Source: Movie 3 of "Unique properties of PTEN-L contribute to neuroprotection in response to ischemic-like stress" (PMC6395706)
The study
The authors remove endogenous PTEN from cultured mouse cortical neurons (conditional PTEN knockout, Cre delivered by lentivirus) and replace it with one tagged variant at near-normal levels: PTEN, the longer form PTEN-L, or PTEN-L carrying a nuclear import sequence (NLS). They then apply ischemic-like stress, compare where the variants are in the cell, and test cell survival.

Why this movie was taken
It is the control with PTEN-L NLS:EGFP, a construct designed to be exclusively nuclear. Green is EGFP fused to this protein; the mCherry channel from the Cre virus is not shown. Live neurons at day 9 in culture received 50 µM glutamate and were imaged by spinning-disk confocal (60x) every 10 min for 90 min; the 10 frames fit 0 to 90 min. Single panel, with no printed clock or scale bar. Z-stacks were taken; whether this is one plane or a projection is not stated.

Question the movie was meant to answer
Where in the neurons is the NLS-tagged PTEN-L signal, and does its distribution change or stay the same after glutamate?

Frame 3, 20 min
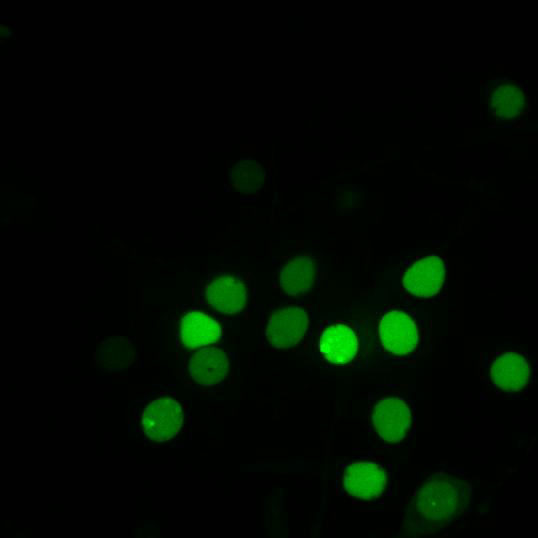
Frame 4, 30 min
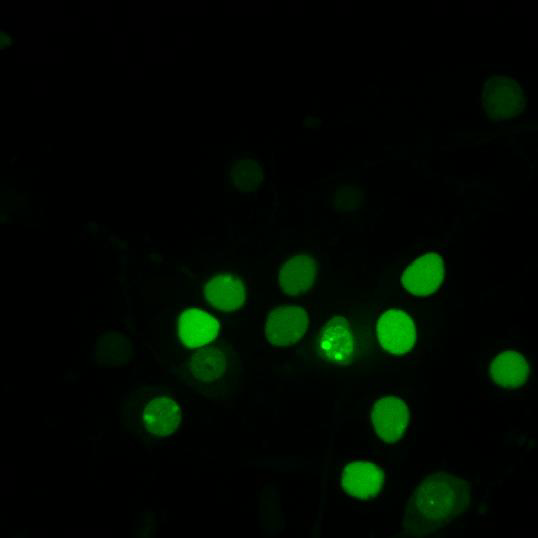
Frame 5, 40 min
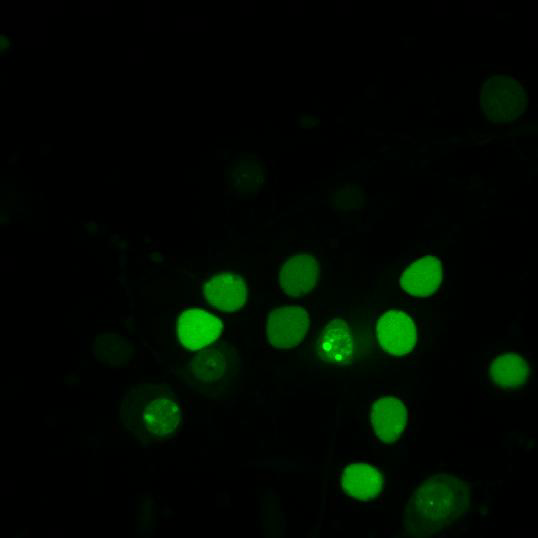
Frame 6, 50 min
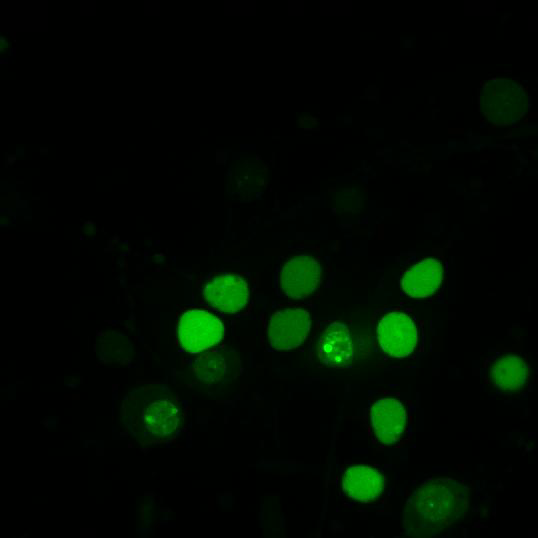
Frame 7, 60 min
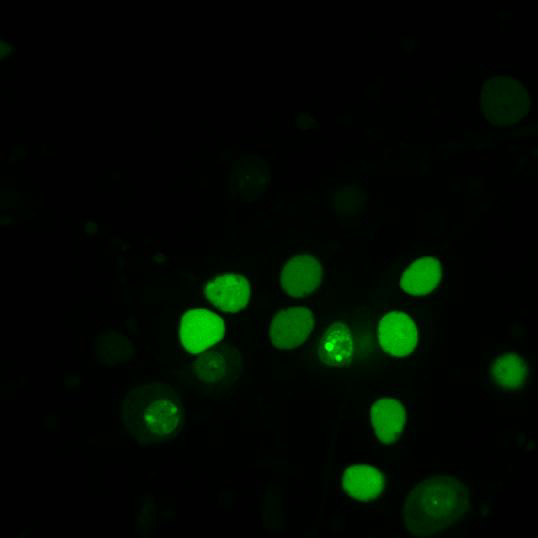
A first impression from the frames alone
A PTEN-L designed to be exclusively nuclear escapes into the soma in a subset of neurons, each at its own time. Seen: nuclear signal falls as the same cell's soma fills, first in the lower-right neuron at 20 min, in four more by 30 min and in the dim upper-centre one by 40-50 min. Most bright neighbours keep full nuclei and dark somata, so bleaching or field-wide focus change is a poor explanation. Known: NLS cargo stays nuclear through Ran-driven import and the pore barrier. Inference: the barrier leaks or import fails when a cell crosses a calcium or energy threshold. If so, nuclear gain of non-NLS PTEN-L under stress could partly be passive equilibration rather than regulated import. Export or cleavage releasing a small EGFP fragment remains possible.

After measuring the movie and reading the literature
Supposedly nucleus-locked protein spills out in glutamate-treated neurons
In one movie of glutamate-treated neurons, a tagged PTEN-L built to stay in the nucleus appears in the cell body of 4 of 16 measured cells clearly, and 2 more less securely, each at its own time; a leaking nuclear barrier is the likeliest but untested cause.

The nucleus-targeted PTEN-L that serves as the fixed control in this paper does not stay put in every neuron. In this single movie, 4 of 16 measured cells clearly gain cell-body signal as nuclear signal falls, 2 do so less securely, 9 retain it and 1 is too dim to call. The lower-right neuron goes first: between 10 and 20 min its nucleus drops from 116 to 75 and the surrounding ring rises from 7 to 27. Three more follow securely by 30 min. Five neighbours keep ring/nucleus ratios of 0.04-0.13 throughout, so global bleaching or defocus is excluded.

Several measurements limit the reading. Only 2 of 6 escapers approach equality; four end at 0.25-0.55, some with bright nuclear foci. In-plane signal is not conserved: four measurable escapers keep 0.54-0.65 of their 10-min total while three clear retainers keep 0.98-1.05. Signal therefore spreads out of plane or leaves the cell. One retainer shows real focus drift.

The PTEN-L:EGFP movie offers a mirror image. Nuclei begin dark; 10 of 14 reach at least 0.85 of cytoplasm by 90 min, two partly, two remain excluded, with flattening profiles in several cells. PTEN:EGFP begins even and is uninformative. The paper's own Fig 4b shows Gab2, another protein, also in the nucleus after glutamate but not in PBS. Yet PTEN-L enters earlier and in more cells than the NLS form leaves, so a single event does not trivially account for both; regulated release of PTEN-L may contribute.

I favour failure of nuclear compartmentation in individual injured neurons (about 60%), whether by leak, lost import or both. This is inference. Import failure alone, a small EGFP fragment and regulated transport remain open. The size evidence (about 110 kD) comes from the other construct and a cropped blot. No untreated movie, inert tracer, calcium reporter or death dye exists here, so glutamate dependence of NLS escape and its mechanism are untested. Stochastic calcium collapse in glutamate-treated cortical neurons makes the staggered timing plausible.

The paper calls the construct immobile and exclusively nuclear, while its 60-min panel visibly shows the halos. It never quantifies this construct. Calcium-linked pore damage in neurons is known (which cites an acute excitotoxicity study I could not open), and nuclear protein loss occurs in hypoxic neurons. The phenomenon's kind is thus known. What remains new is narrow: this control leaks in a counted minority of cells, which raises, without proving, that part of PTEN-L's reported nuclear translocation is passive.

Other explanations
1. Import failure (ATP/Ran) without leak, 13%. For: NLS cargo relies on re-import. Against: fast filling in LR within one 10-min interval; does not itself explain PTEN-L entry.
2. Cleavage giving a small EGFP fragment, 10%. For: protease activity is expected; foci remain; the NLS is N-terminal and EGFP C-terminal, so a cut would separate them. Against: PTEN-L:EGFP keeps its roughly 110 kD band in both fractions after glutamate, but that blot is cropped and not of this construct.
3. Regulated export, or separate regulated PTEN-L import by release from membrane partners such as Gab2 (the paper's view), 12%. For: PTEN-L enters earlier and more often than NLS leaves; Gab2 binding is lost. Against: mostly level endpoints; Gab2 itself also enters; nuclear exclusion of the NLS form is never seen.
4. Focus change, bleaching or plasma-membrane rupture alone, 5%. For: n7 focus softening; escapers lose total signal, so leakage from the cell may accompany or follow escape. Against: retainers n5, n8, n9 keep 0.98-1.05 of signal; escaped somata hold signal for an hour.
Handling or light rather than glutamate as the trigger cannot be separated for the NLS construct; PBS images in Fig 4b speak only for PTEN-L.

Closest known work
Nearest opened: PMC5206745 (keyword passages): calcium-permeable AMPA receptors activate calpain, degrade nucleoporins and disturb transport in ALS-model motor neurons. Same: calcium-linked barrier/transport damage in neurons. Differs: slow disease, fixed tissue, no live per-cell cargo escape or PTEN-L. It cites Bano et al. 2010 (Cell Death Differ 17:119) for pore disruption in acute excitotoxicity; probably closest of all but not available to open, so it may already cover the mechanism.
PMC6170374 (opened passages): hypoxic neurons show nuclear expansion, enlarged pores, HMGB1 leaving nuclei; fixed brain, another protein.
PMC9313431 (opened passages): stochastic per-neuron calcium/mitochondrial collapse in glutamate; no nuclear-barrier readout.
PMC8266328 (abstract only): PTEN nuclear translocation after OGD; no NLS form.
PMC6395706 (source): displays but does not describe escape.
Left as new: live, per-cell escape of PTEN-L NLS, and what it implies for this paper's control and translocation claim.

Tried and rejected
Ring measure alone falsely flags n1-n4; rejected by inspection. Watershed totals merge touching cells. Full redistribution with conserved signal was tested in a check and failed: escapers keep 0.54-0.65, clear retainers 0.98-1.05. Approach to equality as a general rule failed: only 2 of 6 escapers. Fixed-region ratios in PTEN-L gave 8 of 14 at >=0.9 with values up to 1.42, inflated by moving cytoplasm; re-placed regions gave 10 of 14 at >=0.85, maximum 1.15. The start ratio of that measure is imprecise in g and b. Expression level as predictor: escapers start at 27-254, retainers about 100-220, no evident relation. Searches found no report of this escape.

